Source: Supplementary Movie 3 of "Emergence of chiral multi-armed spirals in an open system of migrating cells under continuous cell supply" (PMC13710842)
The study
The authors use the KI-5 mutant of the social amoeba Dictyostelium discoideum, which lacks chemotaxis and does not aggregate when starved. They study how these cells move individually and collectively on non-nutrient agar when cells are continuously supplied from a pellet, and compare this with computer models.

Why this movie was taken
It is the low-density migration assay. A small amount of cells was scraped with a pipette tip from a dense region of a larger KI culture and placed on a separate non-nutrient agar plate. There is one panel, label-free phase contrast (4x objective, inverted microscope, dish upside down). There are no fluorescent markers; the bright-rimmed objects are single cells and small cell clusters, and the authors tracked the centroids of both together, leaving out large clusters. A cell is taken as about 20 µm across. Images were taken every 30 s as tiles; the movie file may show fewer distinct time points. The printed clock runs from 00:00 to 06:40, apparently hours:minutes (unit not printed). Scale bar 500 µm.

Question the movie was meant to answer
As cells and small clusters migrate at low density, do their paths turn to one side more than the other, or equally to both?

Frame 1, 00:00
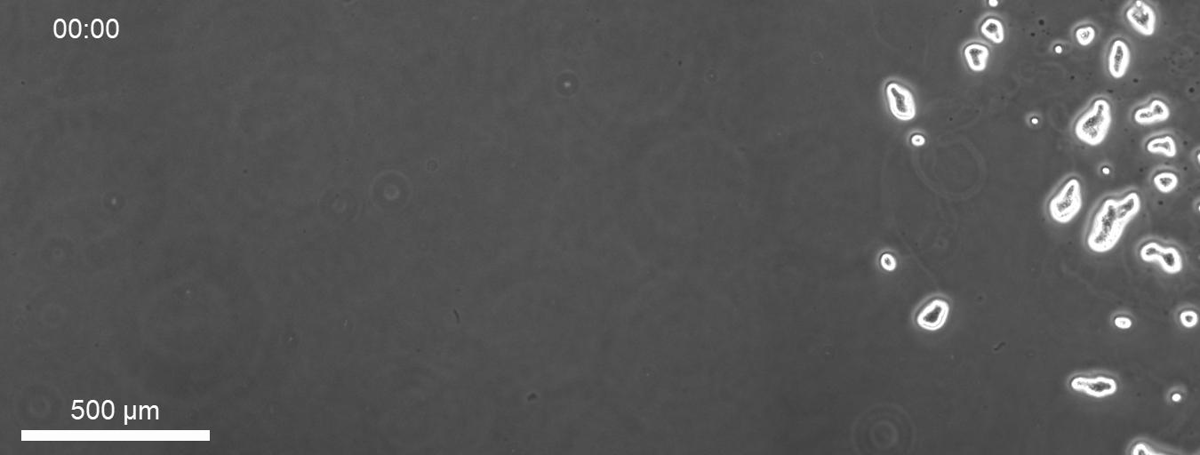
These are starved Dictyostelium amoebae of the KI-5 mutant crawling on bare agar. A Dictyostelium cell normally moves by pushing out actin-driven pseudopods at its front while myosin II contracts its rear, and starved wild-type cells steer this machinery up cAMP gradients to aggregate. KI-5 cells lack chemotaxis and do not aggregate, so their paths should mainly reflect intrinsic polarity, persistence and contact with neighbours. The experiment asks whether that intrinsic motion turns to one side more than the other; low density keeps collisions from dominating the answer.

At this moment the population sits at one edge of the field, presumably nearest the deposited cells, with more than 2 mm of unoccupied agar ahead of it. The smallest bodies, about 20 µm across, are probably single cells, while the largest, nearly 200 µm long, must hold many cells. Cells therefore already cohere without chemotactic aggregation, probably through adhesion after chance contact or because they were transferred as clumps. Several clusters are elongated, and some are two-lobed, which could mean merging, splitting or simple deformation. Faint curved lines on the agar near the foremost clusters may be tracks of earlier movement, but a single frame shows neither direction nor handedness.

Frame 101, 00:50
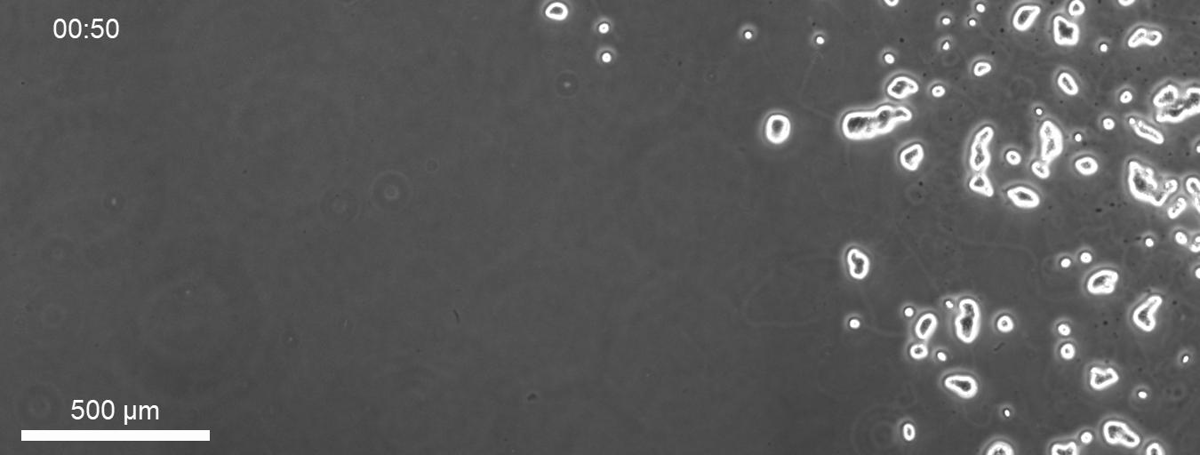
The population is spreading onto bare agar as cells keep arriving from the dense side. Many more cells and small clusters are present, and the foremost now lie about 0.9 mm beyond the earlier leaders, although these are probably different individuals. Dispersal of self-propelled cells from a crowded source can account for this advance without chemotaxis.

Movement is persistent but not straight. Crawling cells leave fine trails, which supports reading the earlier lines as tracks; these may be secreted material or deformed agar. One trail records a cell that advanced, then apparently made a U-turn to its left, while a leading cluster seems to have curved right. Two paths cannot establish a bias.

Clusters also remodel: a large branched mass assembled near the source around 00:34, and smaller bodies replaced it by 00:50, through breakup or departure. Adhesion is thus probably reversible, with cells pulling in different directions opposing cohesion.

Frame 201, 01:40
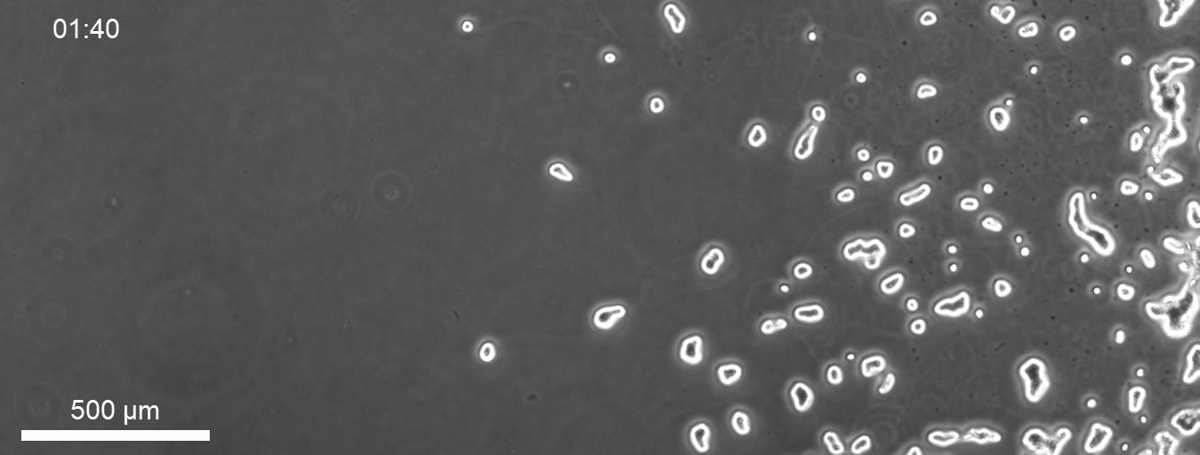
The population is filling in behind its leading edge more than it is extending outward. The foremost body is only about 0.2 mm farther from the source than at 00:50, and that gain came late. The leading cluster of 00:50 lingered within about 100 µm of one spot near the side of the field and was gone by 01:20, probably off that side, which left the frontier about 0.3 mm farther back. From 01:32 a smaller body ran outward at roughly 30 µm/min and became the new leader. In the same period, bodies in the outer territory rose from about six to more than twenty, so continued supply carried the bulk forward while individual leaders came and went. This fits persistent but turning walks and needs no attractant.

Clusters keep exchanging members. Near the source, a large mass stood at 01:06, dumbbell-shaped bodies with narrow necks at 01:15, and new large masses by 01:40. The necks suggest lobes pulling against adhesion, though they could also form during merging. Large masses stay mostly on the crowded side, probably because collisions are more frequent there, while small bodies dominate farther out. Fine trails now criss-cross the agar. Isolated bodies can be followed from minute to minute, but contacts soon blur identities in the crowd, so the readable paths are too few to judge left or right turning.

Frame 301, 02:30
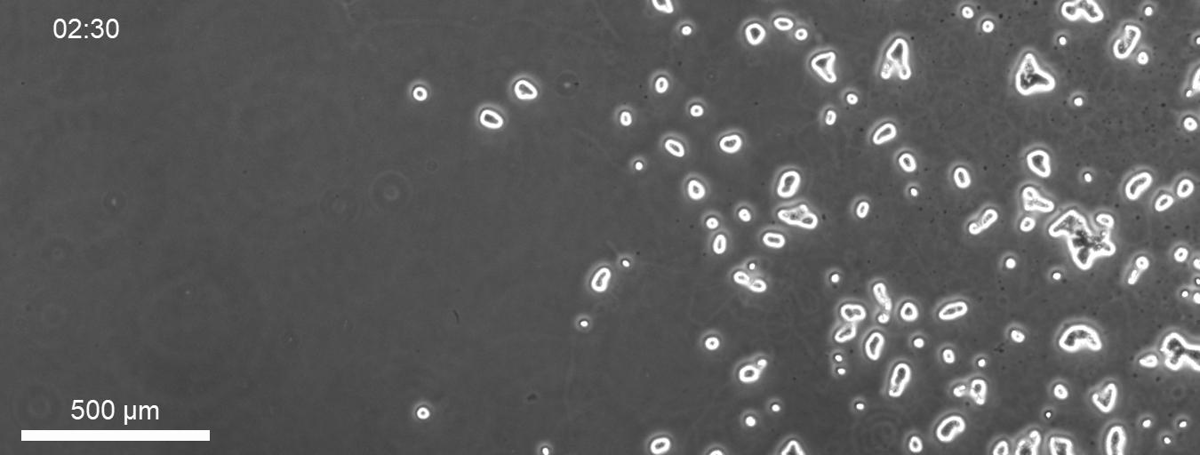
The population keeps filling the outer agar, but its frontier fluctuates instead of advancing steadily. The leader of 01:40 kept running, reached about 0.3 mm farther out by 01:50, and left through the side of the field at 01:53. A body of similar size was near the same place by 02:01 and then wandered within about 100 µm until about 02:25 before it too left view, so at 02:30 the front lies only about half as far beyond its 01:40 position. Over the same 50 minutes, bodies in the most forward part of the occupied zone roughly doubled, from about ten to twenty. Leaders are thus lost sideways or mill about while supply from behind continues, as expected for persistent walkers with no outward cue.

Cohesion is still not progressing to aggregation, consistent with the KI-5 defect. Near the source, lobed masses and necked bodies keep appearing and being replaced, and a branched mass nearly 200 µm across stands at 02:30 among many small bodies. Large masses are not confined to the crowded side, since a lobed one lay well forward around 01:56, perhaps formed by collision as local density rose. Left or right bias remains unresolved, because too few paths stay free of contacts.

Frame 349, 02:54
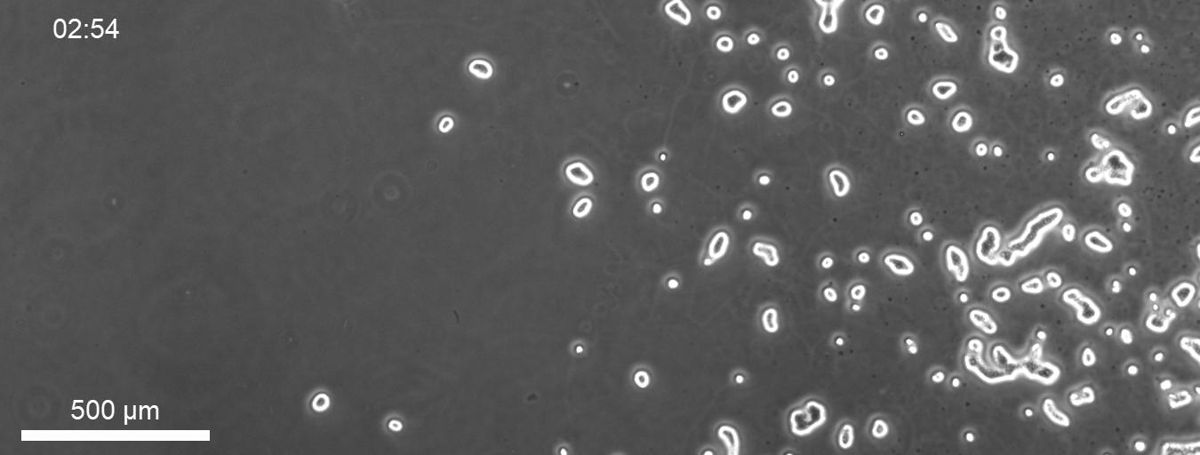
Some small bodies in the outer population stall while others keep roaming. One foremost small body moved about 110 µm back toward the source, then held its position from 02:34 to 02:54. Another nearer the side edge has hardly moved since about 02:42, and a third, the size of a single cell, has only jiggled within about 30 µm over the same time. These could be cells that lost polarity or push pseudopods without net traction. Stalling, as well as leaving the field and turning back, can therefore restrain the frontier.

A somewhat larger body advanced from 02:42, passed close to a stalled one, and curved sharply right as viewed, at almost 30 µm/min and without visible contact, so the turn may be intrinsic. The new foremost body entered from the side by 02:50 and then headed partly back, so it does not show outward progress.

Near the source, the branched mass was gone by 02:38, yet masses over 200 µm long stand at 02:54, so cohesion remains transient. One turn cannot establish a bias.

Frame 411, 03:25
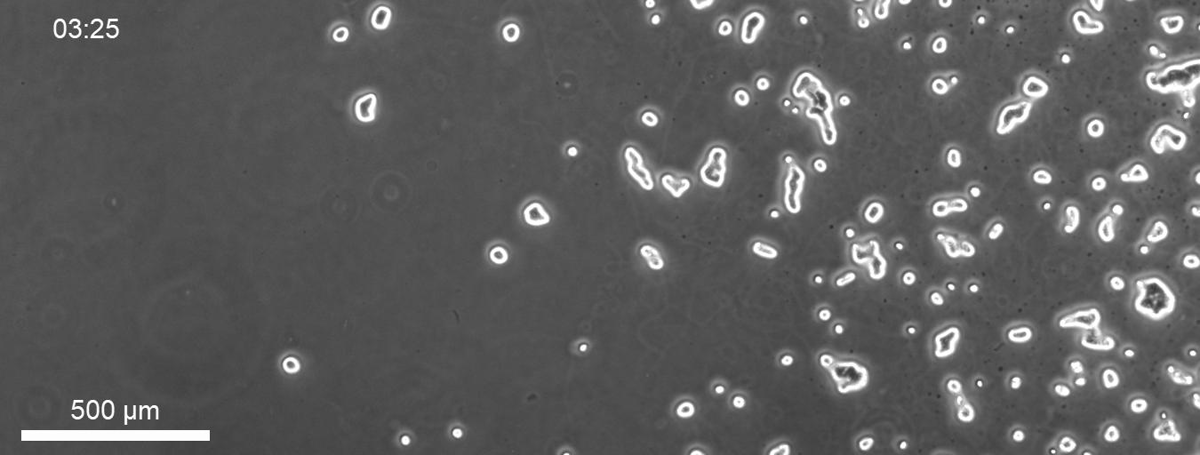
The cells' wandering keeps them from gaining ground. The foremost body at 03:25 lies only about 80 µm beyond that at 02:54. It is the same isolated body throughout: it went back toward the source, returned outward and looped mainly to the right as viewed, covering about 0.7 mm for a net shift near 130 µm. Such looping holds back the frontier even in motile cells, but one path says nothing about bias.

Stalling varies. One body of single-cell size has only jiggled in place for the full half hour, so it may be non-polarised or damaged. The small body stalled at 02:54 instead set off at 03:00, ran about 290 µm outward in 9 minutes, and stopped again from 03:09. Its motility machinery therefore switches off and on reversibly.

Contact then reshaped this outer group within minutes. A two-lobed cluster split at about 03:18, and at 03:22 one daughter reached the paused body and fused with it. Another body joined at 03:24–03:25, while two others merged nearby. Clusters can thus take up a stalled neighbour. Nearer the source, the branched mass was gone by 02:59, and C-shaped and three-armed masses followed within minutes. Adhesion probably gives way to divergent traction, so clusters grow and split without accumulating.

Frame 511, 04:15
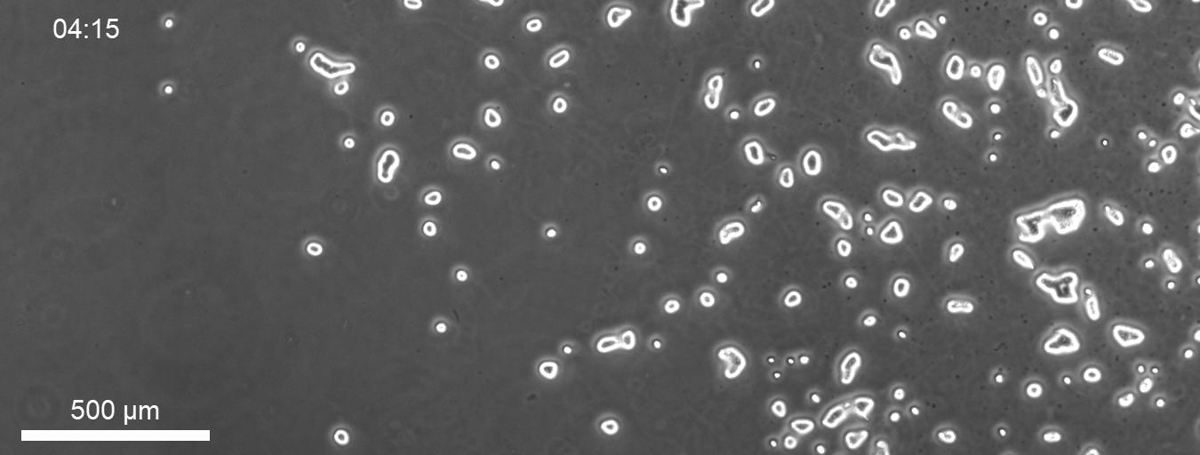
The population is gaining ground again, through a new pioneer and fresh arrivals instead of its old leader. That leader stayed in one small area until about 03:38, then turned back toward the source. Meanwhile a cluster just formed by fusion in the outer group ran along the side of the field at nearly 30 µm/min, and by 03:44 lay about 0.3 mm beyond the 03:25 leader. It then looped left, and at 03:52 it shed a body of single-cell size and went back toward the source. The single cell stayed out as the pioneer, roaming over a small area, so the frontier barely moved afterward. Fission can thus leave lone cells at the front. Behind it, bodies in the outer half of the field roughly doubled, from about 12 to 25, consistent with continued supply plus turning walks.

One single-cell-sized body has kept jiggling within about 40 µm for 50 minutes, supporting a persistent motility defect, and a cluster that passed close by at 04:11–04:14 did not take it up. Another small body ran out, then stalled from 03:39 to 04:15, when a cluster had come up beside it.

Near the source, a scalloped chain almost 300 µm long at 03:34 had broken into several pieces by 03:36, perhaps because multiple fronts pulled it apart. By 04:15 a waisted mass stands nearby, merging or splitting. Cohesion remains transient, and turning bias unresolved.

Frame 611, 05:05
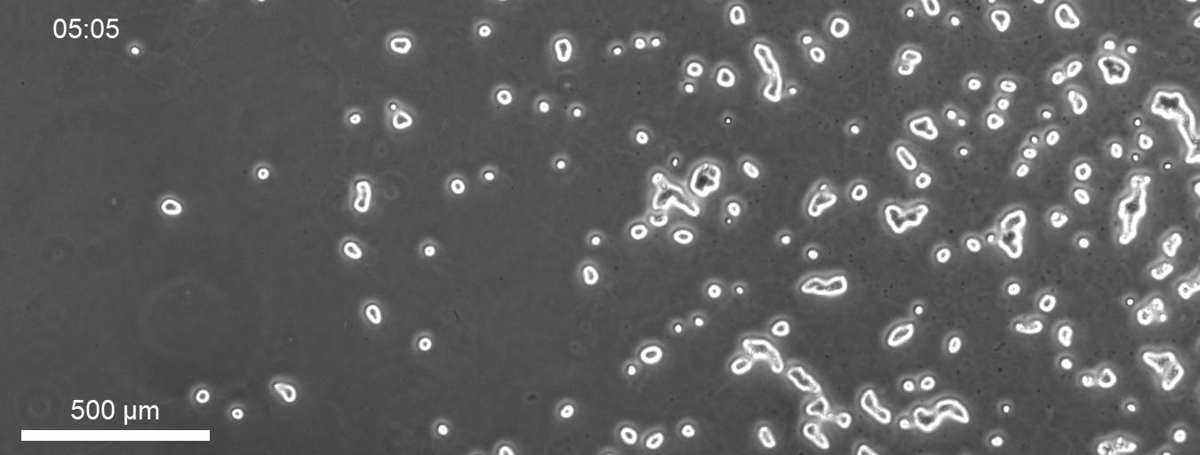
The population is sending out a few pioneers while its frontier keeps wavering. The two foremost bodies are of single-cell size and wander back and forth: one reached about 200 µm past the 04:15 edge by 04:27, while the other covered over 500 µm in 20 minutes and ended where it began. The lead at 05:05 is only about 90 µm ahead of 04:15. They move at nearly 30 µm/min, so their small gain reflects frequent turning, not slowness. A small cluster that pulled out of an elongated one around 04:49 kept its heading better, curving gently left over more than 450 µm by 05:05 at about 34 µm/min. That is near the upper end for KI cells, which average about 18 µm/min outside dense bands with wide spread (PMC7213982). The whole outer half gained few bodies, so inflow and loss now nearly balance.

Contact redistributes cells. At 04:16 a cluster took up a small body that had been stalled beside it and divided in two at about the same time. A branched mass assembled in the middle of the field after 04:56, ringed by small bodies, while the waisted mass near the source had broken up by 04:32. A row of small bodies stayed nearly in place until about 04:40, then dwindled among passing clusters; a lobed cluster now lies there, so some may have been picked up. One left curve settles no bias.

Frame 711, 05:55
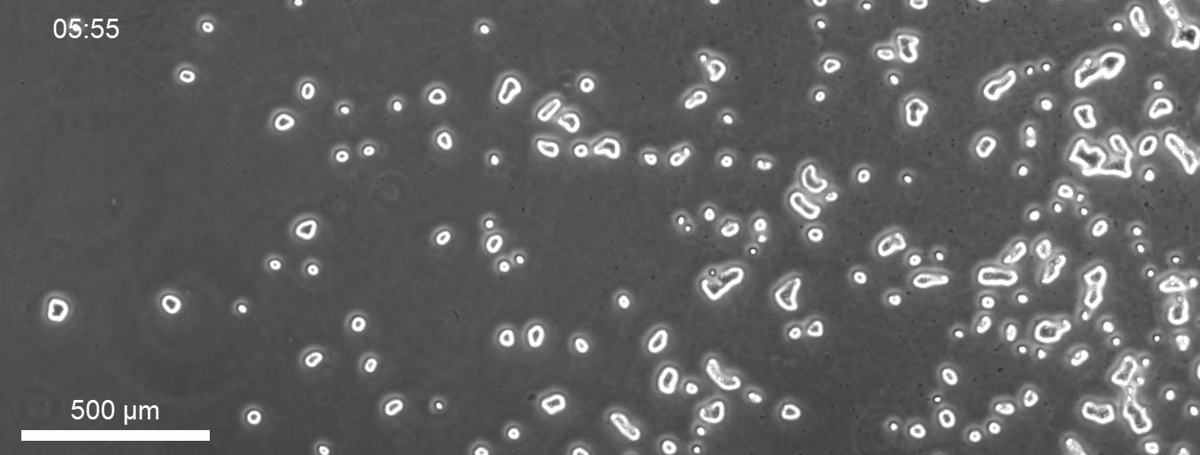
The population has resumed filling the outer agar, and its pioneers now reach the limit of view. Bodies in the outer half rose from about 28 to about 45, so the near balance of inflow and loss at 05:05 was only a lull. The current leader lies about 200 µm beyond the 05:05 one, but the visible field now understates the spread. The small cluster that led by 05:12 turned about near the outer edge, ran out again and left view at 05:30, and at 05:15 another body came in from beyond that edge, heading back toward the source.

Contact repeatedly reshapes the front. The returning body and a neighbour drew together from about 05:21, fused at 05:30, moved partly back toward the source as one elongated body, and had separated by 05:40. By 05:44 two of the bodies there had joined again, and this product turned gently left, ran outward at about 30 µm/min and became the 05:55 leader. Adhesion can thus redirect pioneers either way, and it lasts only about ten minutes here.

Nearer the source, a scalloped chain about 270 µm long at 05:46 was gone by 05:50, and the mid-field branched mass had gone by 05:14. Cohesion remains transient, and turning bias unresolved.

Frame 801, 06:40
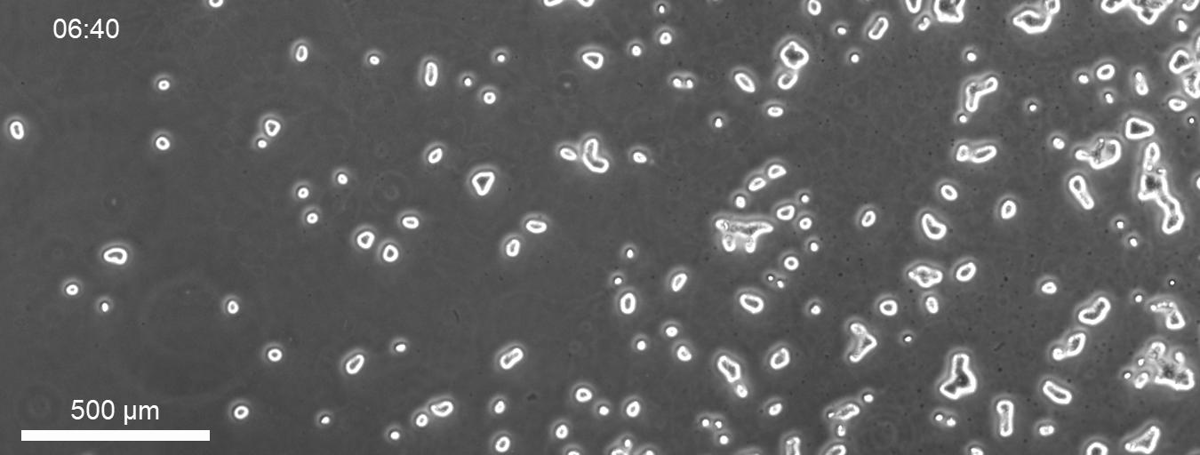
The population is redistributing outward more than growing: the outer half still holds about 45 bodies, but those in its most forward part roughly doubled, from four to eight. The plateau suggests the filling seen at 05:55 was another pulse, with arrivals again balanced by return, merging or exit.

The frontier keeps turning over. The 05:55 leader made a broad left loop of almost 600 µm and headed back toward the source by 06:13. A second body ran outward behind it, split in two at about 06:05, and one daughter left across the outer edge at 06:12. By 06:18 the foremost body lay roughly 200 µm back from the edge. A later small cluster then ran outward and curved gently left over about 500 µm at roughly 30 µm/min. At 06:32 it split: the smaller daughter sped ahead and left the field at about 06:37, and the larger one leads at 06:40. Fission can thus pass the lead to a fragment. Two left curves by different leaders, after earlier right ones, do not settle bias.

Cohesion remains transient. A large arched mass near the source at 06:02 had gone by 06:10, while a comb-shaped mass appeared mid-field after 06:32. Its several lobes suggest semi-independent fronts held by adhesion. After more than six hours, no lasting aggregation centre has formed, consistent with the KI-5 defect.

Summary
Starved KI-5 amoebae presumably crawl by actin-driven protrusion and myosin-driven retraction, as in other Dictyostelium. Without chemotaxis, their spread should depend on intrinsic persistence, turning, contact and supply from the dense side. At 00:00 a sparse population occupied one edge of bare agar. Its foremost body lay about 1.1 mm farther out by 01:40, 1.6 mm by 03:25, 2.0 mm by 05:05 and 2.3 mm by 06:40, when the field's edge limited the view. Advance was uneven because leaders looped, stalled, returned or left, while new arrivals filled in behind them, notably from 03:25 to 04:15 and from 05:05 to 05:55. Motile bodies of all sizes crawled at roughly 27–33 µm/min, so the slow net gain reflects turning and pausing, not slow crawling. This fits persistent, turning walkers fed from a crowded source, although an outward bias is not excluded. Cells also cohered in clusters that fused, branched and split within minutes, probably because adhesion competed with divergent traction. No lasting aggregation centre formed by 06:40, as expected for KI-5.

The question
Bodies turn both ways about equally, with no bias large enough to be sure of. Over 3-minute steps, 348 tracked single cells and small clusters turned on average right and 365 left, as viewed. The mean was 0.6°/min to the left (95% range 1.6 left to 0.5 right), against heading changes of about 16°/min in either direction. Of 310 tracks lasting at least 15 minutes, 48 turned by more than half a circle to the right and 58 to the left. Individual paths agree: left turns include the U-turn before 00:50 and the leader's loop after 05:55, right turns the curve near 02:54 and the looping leader by 03:25. Over 5-minute steps a leftward lean of about 1°/min appears, but over 8-minute steps it is absent from the earlier tracks, so it is at most a hint. A strong handedness, above roughly 2–3°/min, is unlikely; a weaker one is still possible. Tracks break at contacts, and the dish was viewed from below, so left and right might be swapped. In the companion movie of the dense culture, spiral arms rotate clockwise as viewed, by about 2–4° per 10 minutes. Strong collective handedness therefore does not require an obvious handedness in each isolated path, though a slight individual bias could be amplified.

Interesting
First, clusters were repeatedly lobed or necked and short-lived. One fused at 05:30 and had separated by 05:40, and the scalloped chain of 03:34 broke within about two minutes. Competing fronts may pull against reversible adhesion. KI cells show contact-dependent tail-following, and loss of the adhesion protein TgrB1 reduces it (PMC7213982), so TgrB1 is a candidate, not shown here. I am confident of the turnover, but not of the mechanism. Labelling F-actin and myosin II, and using TgrB1-null cells, would test it.

Second, size seems to go with straightness more than speed. Motile bodies of single-cell size moved at about 27 µm/min, similar to clusters, but their net displacement over 5 minutes was about 0.79 of the path, against about 0.9 for larger bodies. Contact might align polarity and average out turns. Confidence is moderate, because size only approximates cell number. Comparing persistence with nuclear count would test this.

Third, stalling is partly reversible, and clusters can collect stalled cells. One body paused for 26 minutes, ran about 290 µm, paused again, and was taken up by a moving body at 03:22; another was taken up at 04:16. Yet one cell jiggled within about 40 µm for over 90 minutes while a cluster passed close by. Clusters also shed single cells, as at 03:52, which then stayed at the frontier. Uptake and shedding are seen; why cells stall is unknown. Differently labelled cells and a viability dye could show whether the stalled ones are healthy and resume moving after joining.

